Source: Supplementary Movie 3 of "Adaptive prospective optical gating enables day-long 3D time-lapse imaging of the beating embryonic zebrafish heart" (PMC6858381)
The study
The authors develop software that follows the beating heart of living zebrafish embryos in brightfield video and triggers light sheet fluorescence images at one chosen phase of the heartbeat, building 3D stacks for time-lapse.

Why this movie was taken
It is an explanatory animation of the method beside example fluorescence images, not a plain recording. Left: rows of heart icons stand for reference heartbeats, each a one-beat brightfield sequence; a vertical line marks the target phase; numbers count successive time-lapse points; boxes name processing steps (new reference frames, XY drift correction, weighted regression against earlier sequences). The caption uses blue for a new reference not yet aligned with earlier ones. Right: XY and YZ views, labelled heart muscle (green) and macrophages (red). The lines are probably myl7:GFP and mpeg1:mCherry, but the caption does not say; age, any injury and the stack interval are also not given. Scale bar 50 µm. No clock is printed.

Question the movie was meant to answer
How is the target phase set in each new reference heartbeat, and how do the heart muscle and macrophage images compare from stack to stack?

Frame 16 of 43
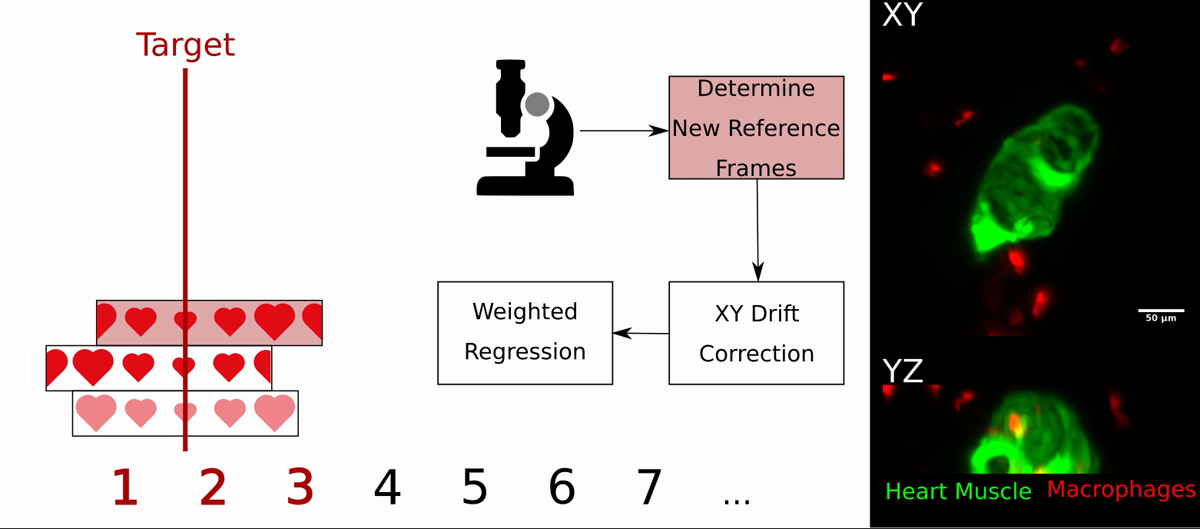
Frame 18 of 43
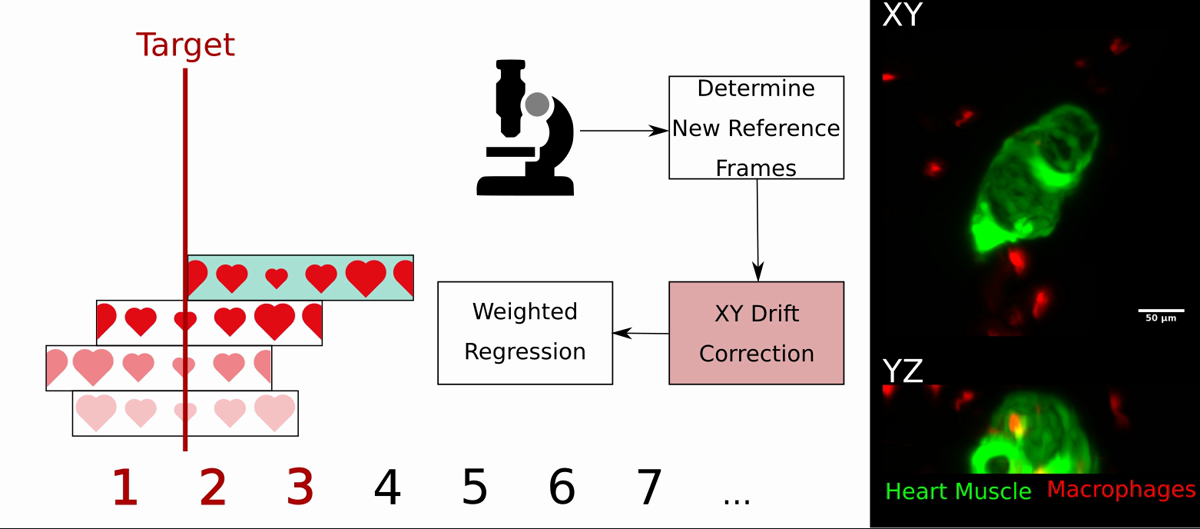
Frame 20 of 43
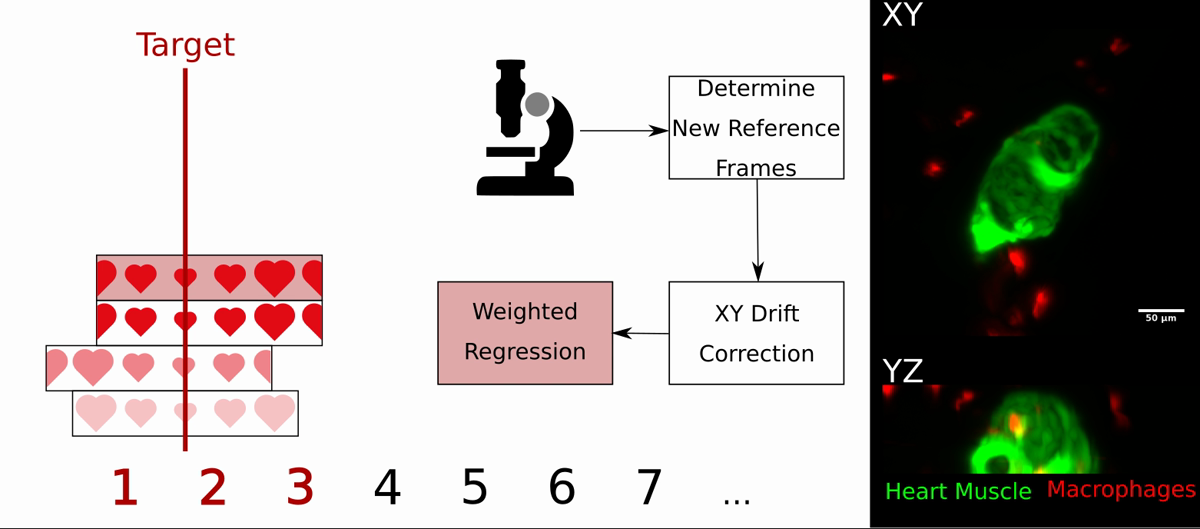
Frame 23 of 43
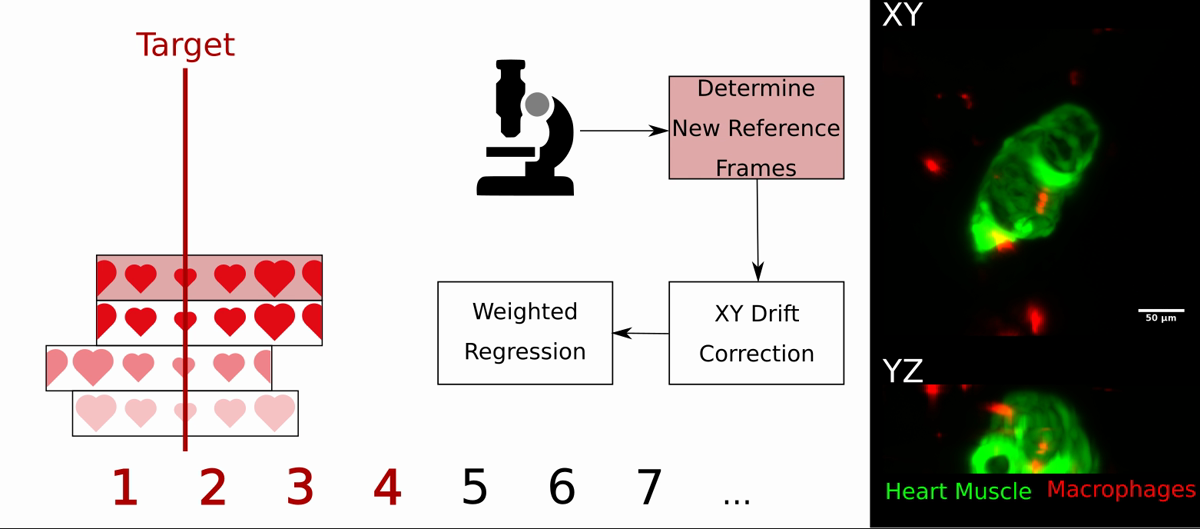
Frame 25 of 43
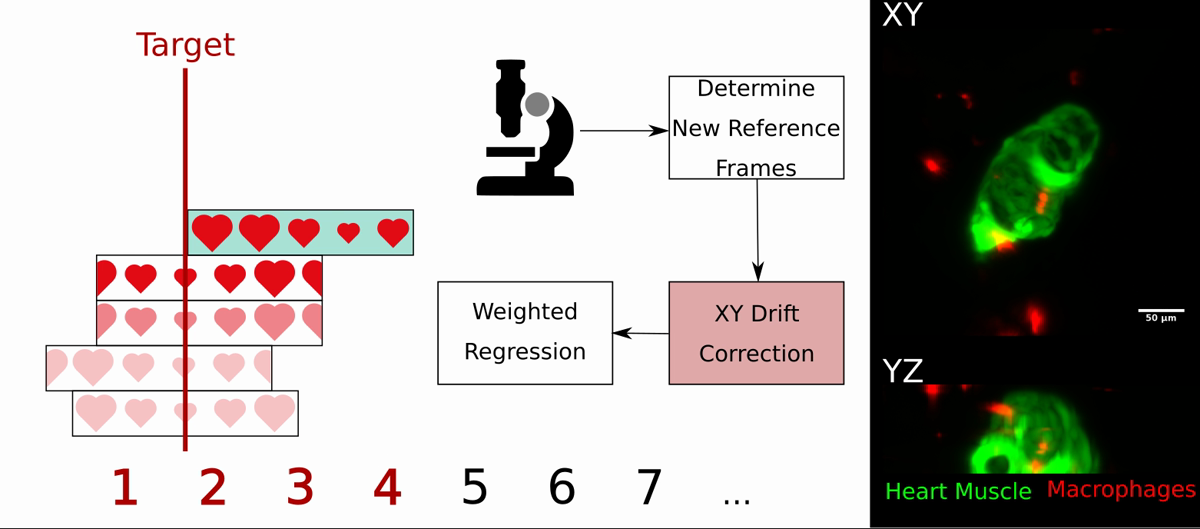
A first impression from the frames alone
Macrophage signal moves to one pole of the heart and is found there in each of the last five stacks. Seen: the nearest large macrophage is well beyond the tip in the first stack and about 30 µm off in the second. It lies just off the tip at frame 15, on it from frame 22, and on or at its outer edge in the stacks starting at frames 29, 36 and 43. From frame 29 YZ places the signal at or clear of the muscle margin, so the outer surface is likely. The muscle barely changes, so a phase error is a poor explanation. Inference: either one cell approached and then probed or circled the tip, or several cells visited the same site in turn. Repeated use of one small site would suggest a local attractant, adhesive niche, dying cells or undisclosed injury, where random patrolling would not favour it. Established: uninjured larval hearts also carry a few macrophages, so this does not prove recruitment.

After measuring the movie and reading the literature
"Macrophage" at heart tip is a visiting neutrophil
The immune cell seen at one end of the fish heart in this animation is real, but all seven images match the paper's Movie 8, where such cells are labelled neutrophils in a laser-wounded heart; it stays about 25 minutes at a spot that neutrophils visit often in this one fish, for reasons the movies cannot show.

The cell the first reader followed is really there: at or just off the bright pole in 5 of 5 stacks from frame 15, and away from it in the 2 before. The movie holds only seven independent stacks. The lower panel, labelled YZ, is an XZ view in all seven. It shows the cell moving around the outside of a ring of muscle, probably an inflow or outflow tract; that anatomy is inference.

The cells labelled macrophages are, on the paper's own evidence, neutrophils. Seven of seven stacks match Movie 8 frames 9 and 11-16, at r = 0.89-0.93 against medians below 0.24 over 460 frames. Movie 8 and Fig. 4b label them mpx:mCherry neutrophils in a heart laser-injured at 72 hpf. The clock runs from 2h24m to 2h45m after injury, so the 'last five stacks' span 12 minutes. The injury is disclosed there, and it lies at the opposite end, about 170 µm away.

Movie 8 completes the visit: a cell approaches over 12 minutes, stays within 30 µm from 2h36m to 3h00m, then leaves along the left margin. One cell is the simplest reading; a 35 µm step leaves room for a swap.

Is the pole special? No uninjured control, 3D tracks or markers are available, so the cause is untested, and all counts come from one fish in projection. The tip edge has 39 occupied runs in 23 hours, more than the wound edge (30). It lies on a band joining busier pericardial pools below and top left. Linked cells do not slow there: 12.2 µm per 3 min, against 9.9-11.5 nearby. Against a pure route, the mean run at the tip (10.4 min) exceeds that at 92% of 106 equally occupied places, or 83% without one 69 min run that sometimes holds two cells. Occupancy drops from 56% to 7% between the second and last quarters, faster than total cell peaks. A modest local hold is therefore possible, at about 30%.

The source text follows wound visits and says other neutrophils keep migrating in surrounding tissue. Fig. 2 only explains the method. The nearest paper, PMC7604347, reports both cell types patrolling the pericardium with tracks concentrated around the bulbus arteriosus. That is enough to make the finding ordinary. What remains is a correction: Movie 3's macrophage label conflicts with Movie 8, and its YZ panel is XZ.

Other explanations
1. Local retention or attraction at the tip (adhesion, chemoattractant, dying cells), about 30%. For: runs longer than at 83-92% of matched places; tip visited at least as often as the wound edge (39 runs, occupancy 29%, against 30 runs, 14%, mean 6.3 min). Against: no slower steps; some open pericardium holds cells longer (up to 15.8 min). Occupancy falls from 56% (second quarter) to 7% (last), faster than cell peaks per frame (9.7 to 6.0): this fits a fading cue, but also a shrinking pericardial pool (5.6 to 2.4 peaks).
2. Several cells replacing one another in frames 15-43, about 20%. For: one 35 µm step in 3 min, fast for a neutrophil. Against: one large object of similar size per stack. Over 23 h, use by different cells is near certain.
3. Injury at the tip, about 2%. The disclosed wound is at the opposite end, about 170 µm away.
4. True macrophages, with Movie 8 mislabelled, about 2%. Paper labels are consistent in figure, caption and tracking supplement; about 4 µm/min here is nearer 4.3 (neutrophil) than 2.1 (macrophage) in PMC7604347, though linking was capped at 30 µm per step and may be biased.
5. Phase error, display fault or bleed-through, about 1%: heart stable, cell moves independently in x, y and z.

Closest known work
Nearest: PMC7604347 (opened). Same injury model and gated imaging; neutrophils and macrophages 'patrol the pericardium, with the majority of tracks concentrated around the bulbous arteriosus', and neutrophils move 4.3 µm/min on injured ventricles. Same: pericardial patrol with repeated passage at a vessel pole. Differs: I could not establish that this tip is the bulbus; the passages read give no visit-by-visit dwell at a pole. Left as new: only the frame match and label conflict, and, from one fish, a modestly longer dwell at this pole.
PMC8601713 (opened): neutrophils cluster at the wound; CDK9 inhibitors send them to pericardium anterior or posterior to the ventricle. No tip count in the passages read.
PMC9616726 (opened): macrophages in the epicardial-myocardial niche after injury; relevant only if the cells were macrophages.
PMC3819623 (abstract opening only): laser ablation model.
PMC6858381: the source.

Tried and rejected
Phase error and repeated-frame artefact. Lower panel as true YZ: it is XZ. Movies 6 and 7 as the source: different hearts by eye. Wound at the tip: rejected. My first claim that visits at the tip are like those in open pericardium held for 15 µm discs but weakened with matched 25 µm discs, so the probability of a pure route was lowered. A literature search for neutrophils at the outflow or atrium of uninjured larvae gave nothing relevant. Naming the pole: left undecided.

